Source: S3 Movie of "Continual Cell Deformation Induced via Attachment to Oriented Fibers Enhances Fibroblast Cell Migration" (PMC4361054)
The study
The authors culture adult human dermal fibroblasts (CF29) on flat spun-cast PMMA films or on oriented electrospun PMMA microfibers, and compare migration speed, cell and nuclear shape, adhesions and contraction over several days. In the main assay, cells leave an agarose droplet placed on the substrate; in some experiments they are plated directly.

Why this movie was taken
It is the flat-film, day 1 movie in a set of four (fibers and film, days 1 and 4). Live cells, single greyscale fluorescence panel. The signal is probably the membrane dye DiD used in the migration assay; the movie caption does not name it. The film was probably coated with fibronectin, as in the main experiments. The methods give a 10× objective at 37°C and one image every 15 min for 60 min (5 images), which fits the roughly 5 distinct frames here, each repeated many times. No clock, scale bar or labels are visible, and the droplet position is not marked.

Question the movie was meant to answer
How do individual fibroblasts move and change shape on a flat surface on day 1, and in which directions?

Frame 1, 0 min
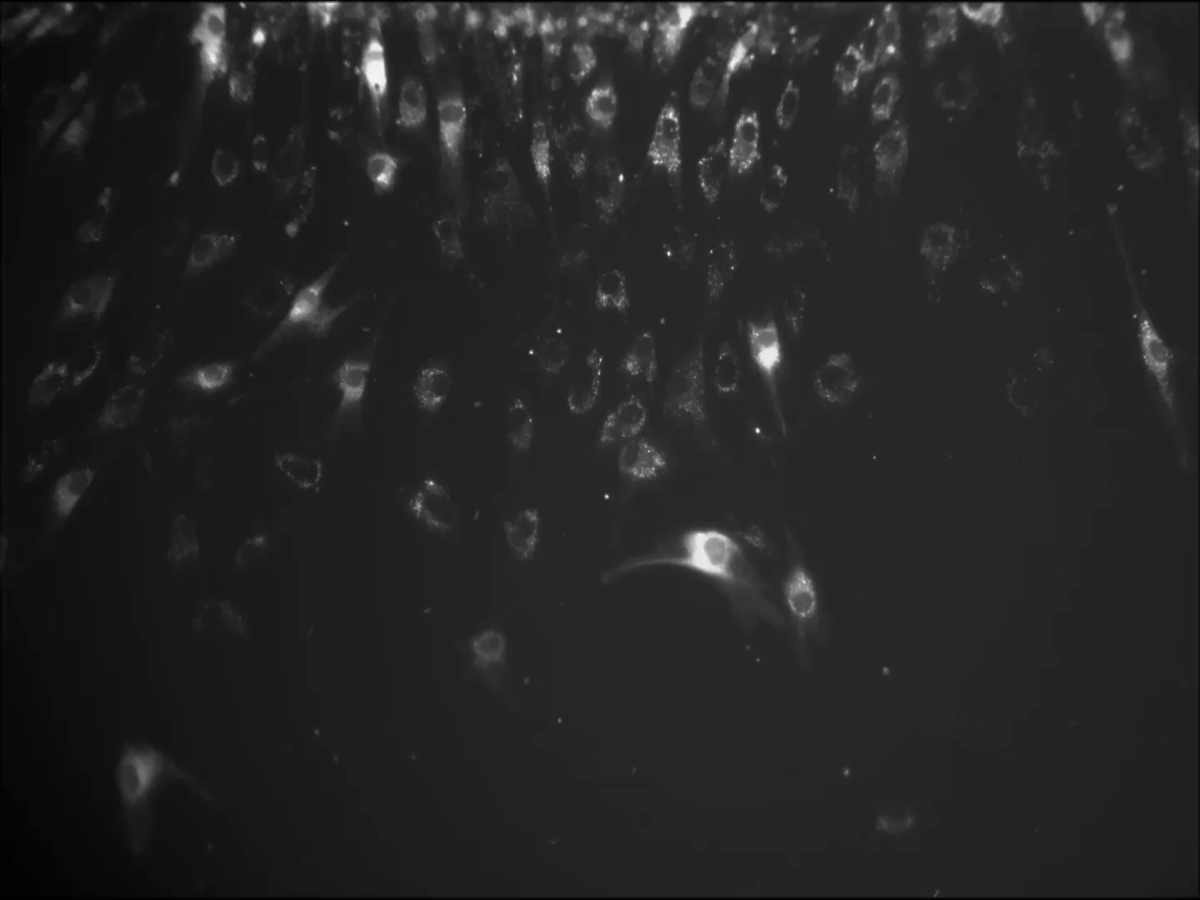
Dermal fibroblasts are leaving a crowded source, probably the edge of the agarose droplet, and spreading as single cells onto empty film. Density falls from a packed band of cells to a few isolated ones far out, so migration is already well under way. A fibroblast normally crawls by pushing out an actin-driven lamellipodium, anchoring it through integrins (here probably to fibronectin), and using myosin contraction to pull the nucleus forward and release the tail. A flat film offers no ridge to steer by, so the test is whether crowding and open space alone give the cells a direction.

The label, probably DiD, sits mostly in puncta around unlabelled nuclei, which suggests the cells have endocytosed much of the membrane dye. The thin lamellae are therefore nearly invisible, and these rings mark cell bodies rather than full outlines. Many cells near the source are elongated along the outward axis, whereas shapes and orientations are more mixed farther out. The brightest cells reveal more: some are spindle-shaped with long processes, and one far-out cell extends a curved arm with a smooth concave edge, as expected of membrane under tension between adhesions. Polarity is evident, but one frame cannot tell front from tail.

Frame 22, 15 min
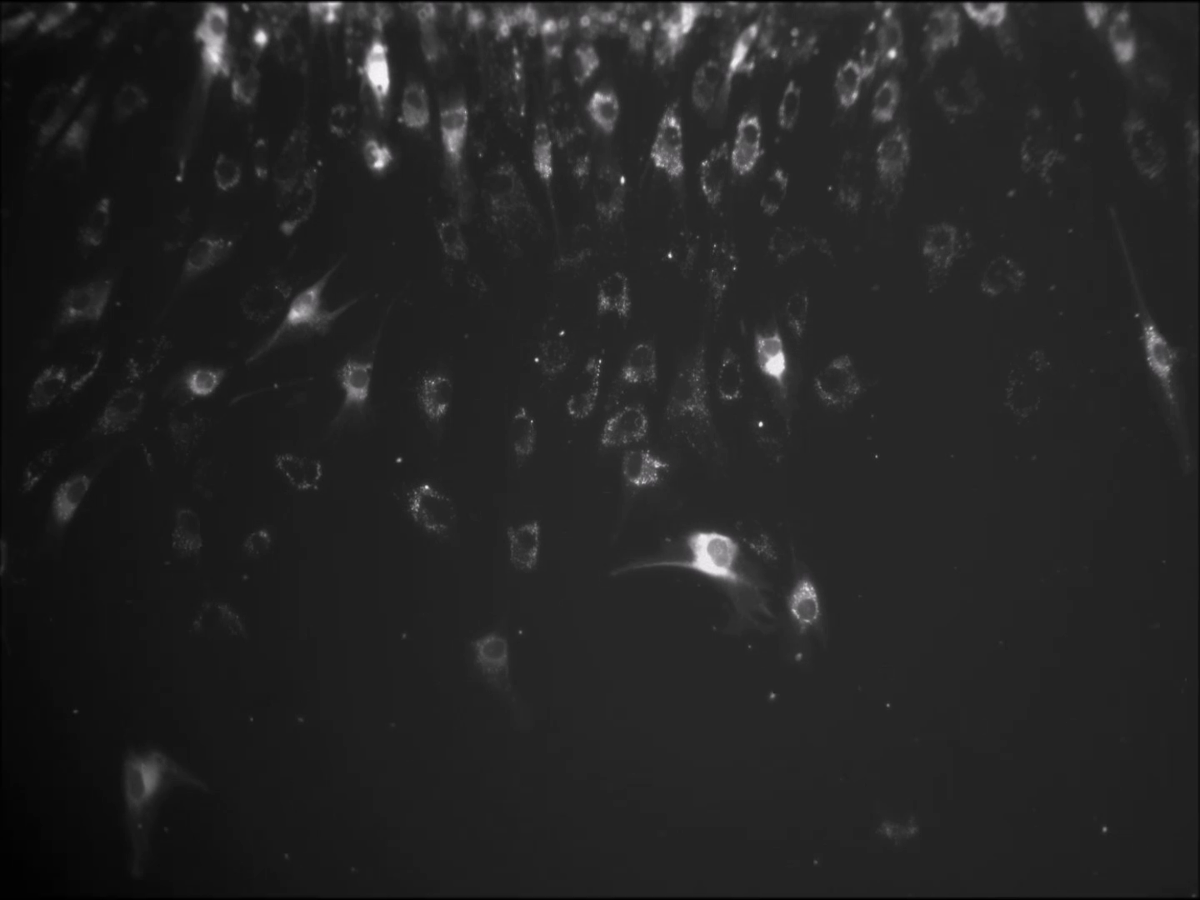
Most fibroblasts take a short step away from the source, and none crosses a full cell length. Several bodies beyond the crowded band, including the spindle cell beside the bright arched one, move outward by about a third to half of a nuclear length. This exceeds the slight drift shared by the whole field. In the outermost cell on the left, protrusion runs ahead of the body: its blunt outward process lengthens by about a nuclear length while its nucleus moves only about a third of that. This fits the usual order, with the front advancing before actomyosin pulls the nucleus forward. One bright mid-field cell advances into its outward process, which looks shorter and fainter, so that process was probably leading.

Direction is biased, not uniform. One bright cell near the source becomes more compact and shifts back inward by more than half a nuclear length, and a bright left-flank cell slides mostly sideways, as if adhesions had released. The arched cell keeps its concave edge and hardly moves, but its arm tip slips toward the body and the outer corner of its lamella fades, suggesting sustained tension with partial release. Other thin processes look sharper, but better focus could explain that, so I would not call it growth. One interval cannot show whether these headings persist.

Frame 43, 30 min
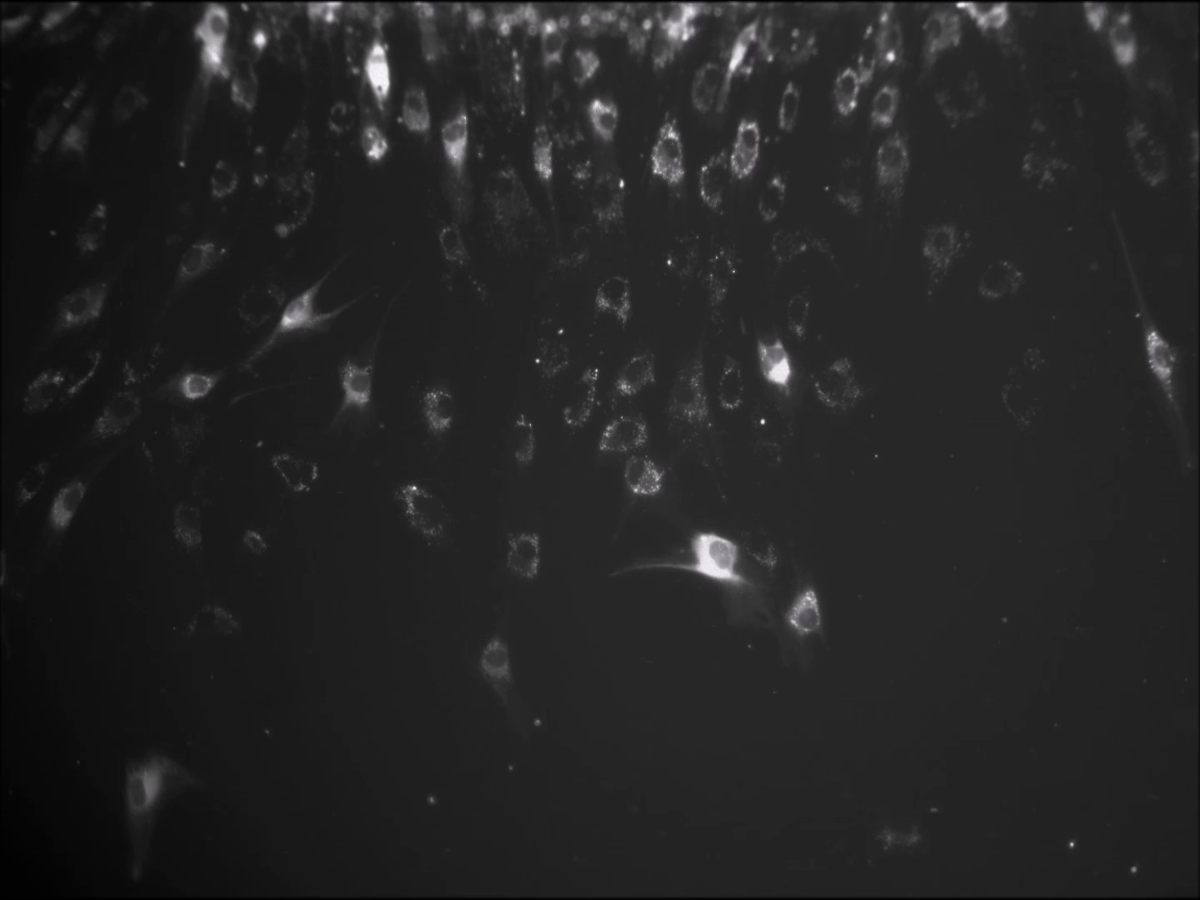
Outward headings now persist: most fibroblasts beyond the crowded band repeat a step of about a third of a nuclear length away from the source, while specks stuck to the film barely move. The spindle cell beside the bright arched cell and several nearby cells keep their course, so polarity lasts at least two intervals without a ridge to guide it. Contact inhibition of locomotion, in which fibroblasts stop moving toward a neighbour they touch (PMC4761371), could explain this with crowded neighbours behind and free film ahead, but contacts are not visible here. On the left flank, bright cells step sideways as well as outward, so headings fan out rather than run parallel.

Shape is less stable than direction. One advancing cell in the central group loses its pointed side projection and becomes more compact, probably as a weak lateral adhesion lets go. The bright mid-field cell loses most of its remaining outward process yet keeps advancing. The arched cell's body hardly moves, and both its curved arm and its broad outward lamella hold, so it is spread and anchored rather than travelling. The bright compact cell near the source shifts inward again, and two faint cells far out on the left also step back toward the source, so the outward bias does not govern every cell.

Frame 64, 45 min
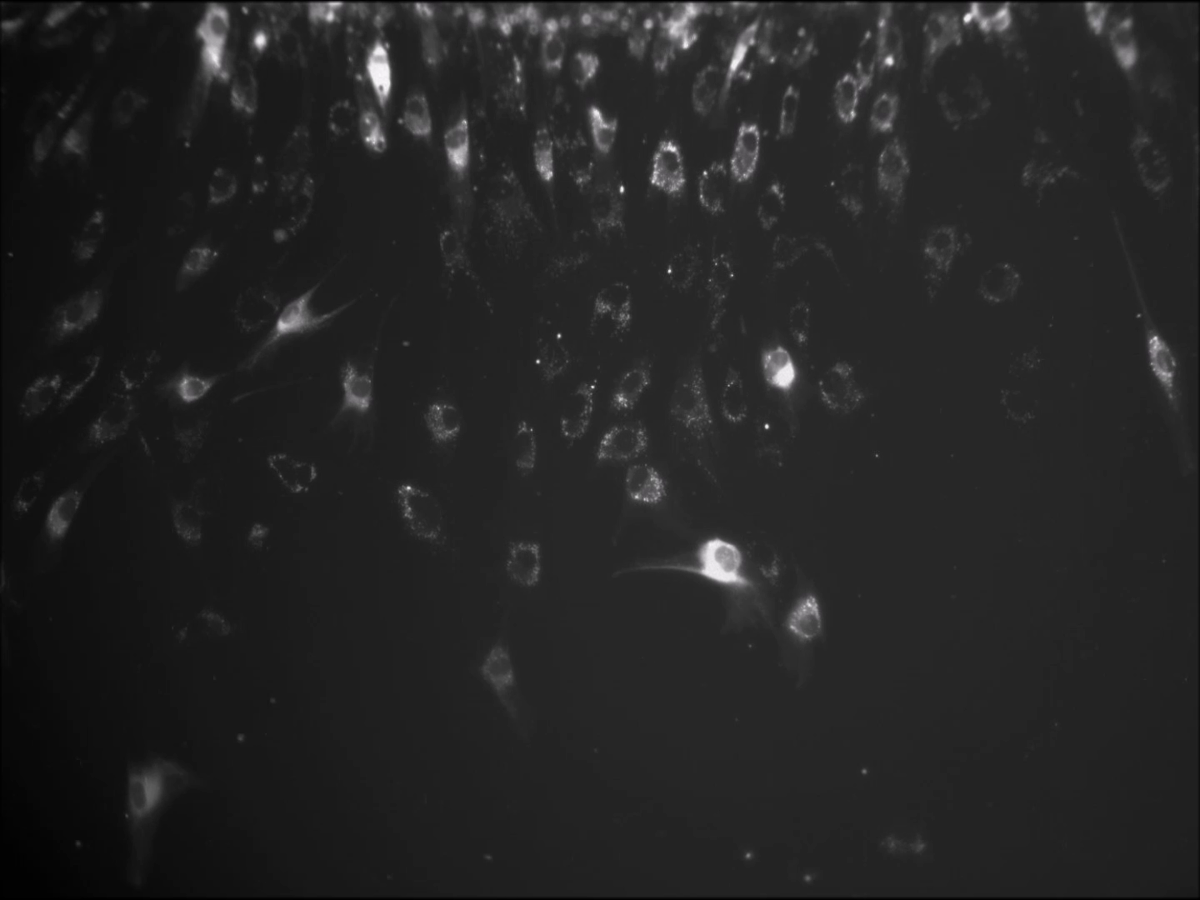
The fibroblasts hold their outward headings for a third interval, although projections come and go on this featureless film. In the central group, nuclei advance by about a third of their length, while specks fixed to the film stay put. The spindle cell beside the arched one pushes its outward lamella forward by nearly a nuclear length, ahead of a shorter step by its body: a front protruding before the nucleus follows. Left-flank cells still veer sideways, and one of them retracts its long outward process by more than a nuclear length. Several right-flank cells barely move.

In some cells near the source and in the bright mid-field cell, label remains concentrated on the outward side of the nucleus. This is probably endosomes gathered near the Golgi and microtubule-organizing centre, which lie ahead of the nucleus in polarized fibroblasts (PMC6373915), but other cells carry their label behind or beside it, so it is no reliable compass.

The arched cell's body loses its angular corner, rounds up and moves slightly outward while its arm tip stays almost fixed. The arm therefore probably acts as an anchored side or rear process. Near the source, one bright cell steps outward with a tapered projection behind it, suggesting a rear adhesion under tension, while another lengthens back toward the crowd.

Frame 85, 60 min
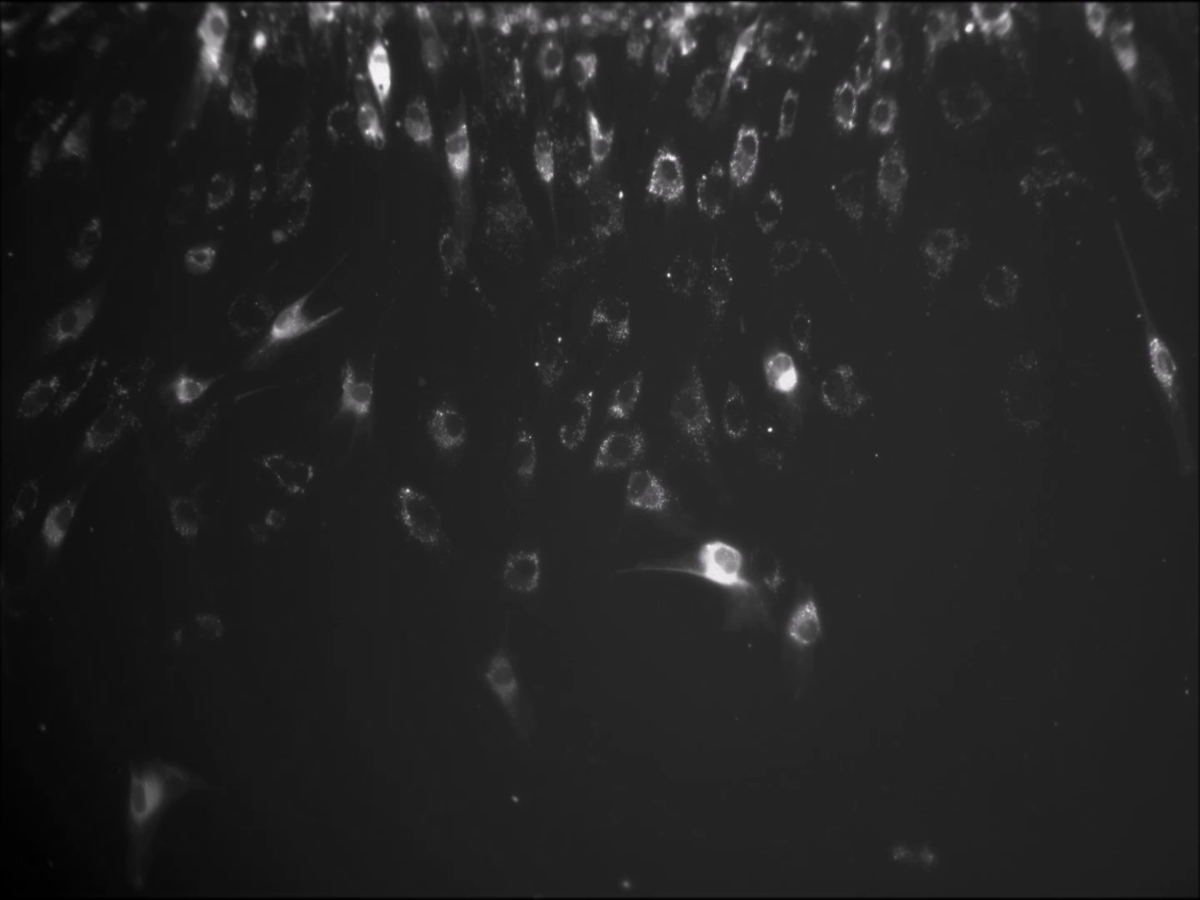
The fibroblasts keep crawling outward for a fourth interval, so most headings last the full hour on featureless film. Most central cells advance by about a third of a nuclear length. The far-out cell ahead of the central group keeps the same pace, narrowing into a spindle as its body follows its outward process; the spindle cell beside the arched one extends its front lamella further. Left-flank cells mostly still veer sideways, and several right-flank cells hardly move.

Near the source, the bright cell with the tapered projection moves outward while the projection's tip barely shifts and its shaft thins. This supports the idea of a rear adhesion still holding against actomyosin pull. The inward-moving cell reaches the flank of a brighter neighbour and takes a smaller step. On the left, another cell loses its elongated outward end and rounds up without advancing, probably because its front adhesions failed, although rounding before division is possible. The arched cell's arm tip slips slightly toward its body, so it is held rather than fixed.

Many central cells thus cover one to two nuclear lengths in the hour, by small repeated steps. Crowding behind and free space ahead probably set this fanned bias, though a chemical gradient could contribute.

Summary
Fibroblasts crawl away from a crowded source, probably the droplet edge. From other work, this takes protrusion at the front, integrin anchorage, actomyosin pull on the nucleus and rear release. At 0 min migration is under way, with cell bodies thinning from a dense band to isolated cells. Label, probably DiD, lies mostly in perinuclear puncta, so lamellae are largely unseen. From 0 to 60 min many central cells step outward by about a third to half a nuclear length per interval, totalling one to two nuclear lengths. Left-flank cells also veer sideways, and several right-flank cells barely advance.

Shapes change more readily than headings. In two cells bright enough to show it, the front runs ahead of the nucleus: the outermost left cell at 0–15 min and the spindle cell at 30–60 min. One central cell loses its side projection by 30 min; a left-flank cell retracts its outward process by 45 min and is round by 60 min. The arched cell rounds up by 45 min, its arm tip slipping inward by more than half a nuclear length over the hour. Near the source one cell moves outward while drawing out a thinning tail at 45–60 min. A bright compact cell instead travels inward throughout, as do two faint cells far out on the left. Crowding probably biases direction, but this is inferred.

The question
Partly answered. On flat film, individual cells move by small, repeated steps, mostly away from the source. Headings fan out, chiefly on the left flank, rather than run parallel, and some cells stay nearly still or go backward. All five frames show this; comparing 0 with 60 min gives net direction, and the intermediate frames show persistence. Shape is mixed: compact bodies, spindles and branched cells coexist, and projections extend, disappear or stretch into a tail without most cells changing course.

The movie cannot give absolute speed without a scale bar, full outlines with mostly internal label, or complete protrusion cycles at 15 min sampling. It also cannot isolate the effect of topography without the fiber movies.

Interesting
1. The bright compact cell near the source moves inward in every interval, covering about two nuclear lengths until it lies against a brighter cell, where its last step is smaller. This could be attraction, recoil or persistent random polarity. The movement is clear, its cause is not. Longer tracking with a membrane or actin reporter would show whether a protrusion leads it.

2. A faint, isolated cell at the far outer edge keeps moving outward with no labelled neighbour close behind it. Continuous contact may therefore be unnecessary; persistent polarity or a soluble gradient could suffice. I am moderately sure of the movement, though dim neighbours could be missed. Tracking sparsely plated cells, or flowing medium to erase gradients, would separate these.

3. The tail-drawing cell near the source advances further per interval at 30–60 min than at 0–30 min while its tail tip barely shifts. Its rear adhesion may be long-lived and its body pulled strongly forward. I am fairly sure of the stretching, less of the mechanism. Paxillin imaging, laser cutting of the tail and myosin inhibition would test it.

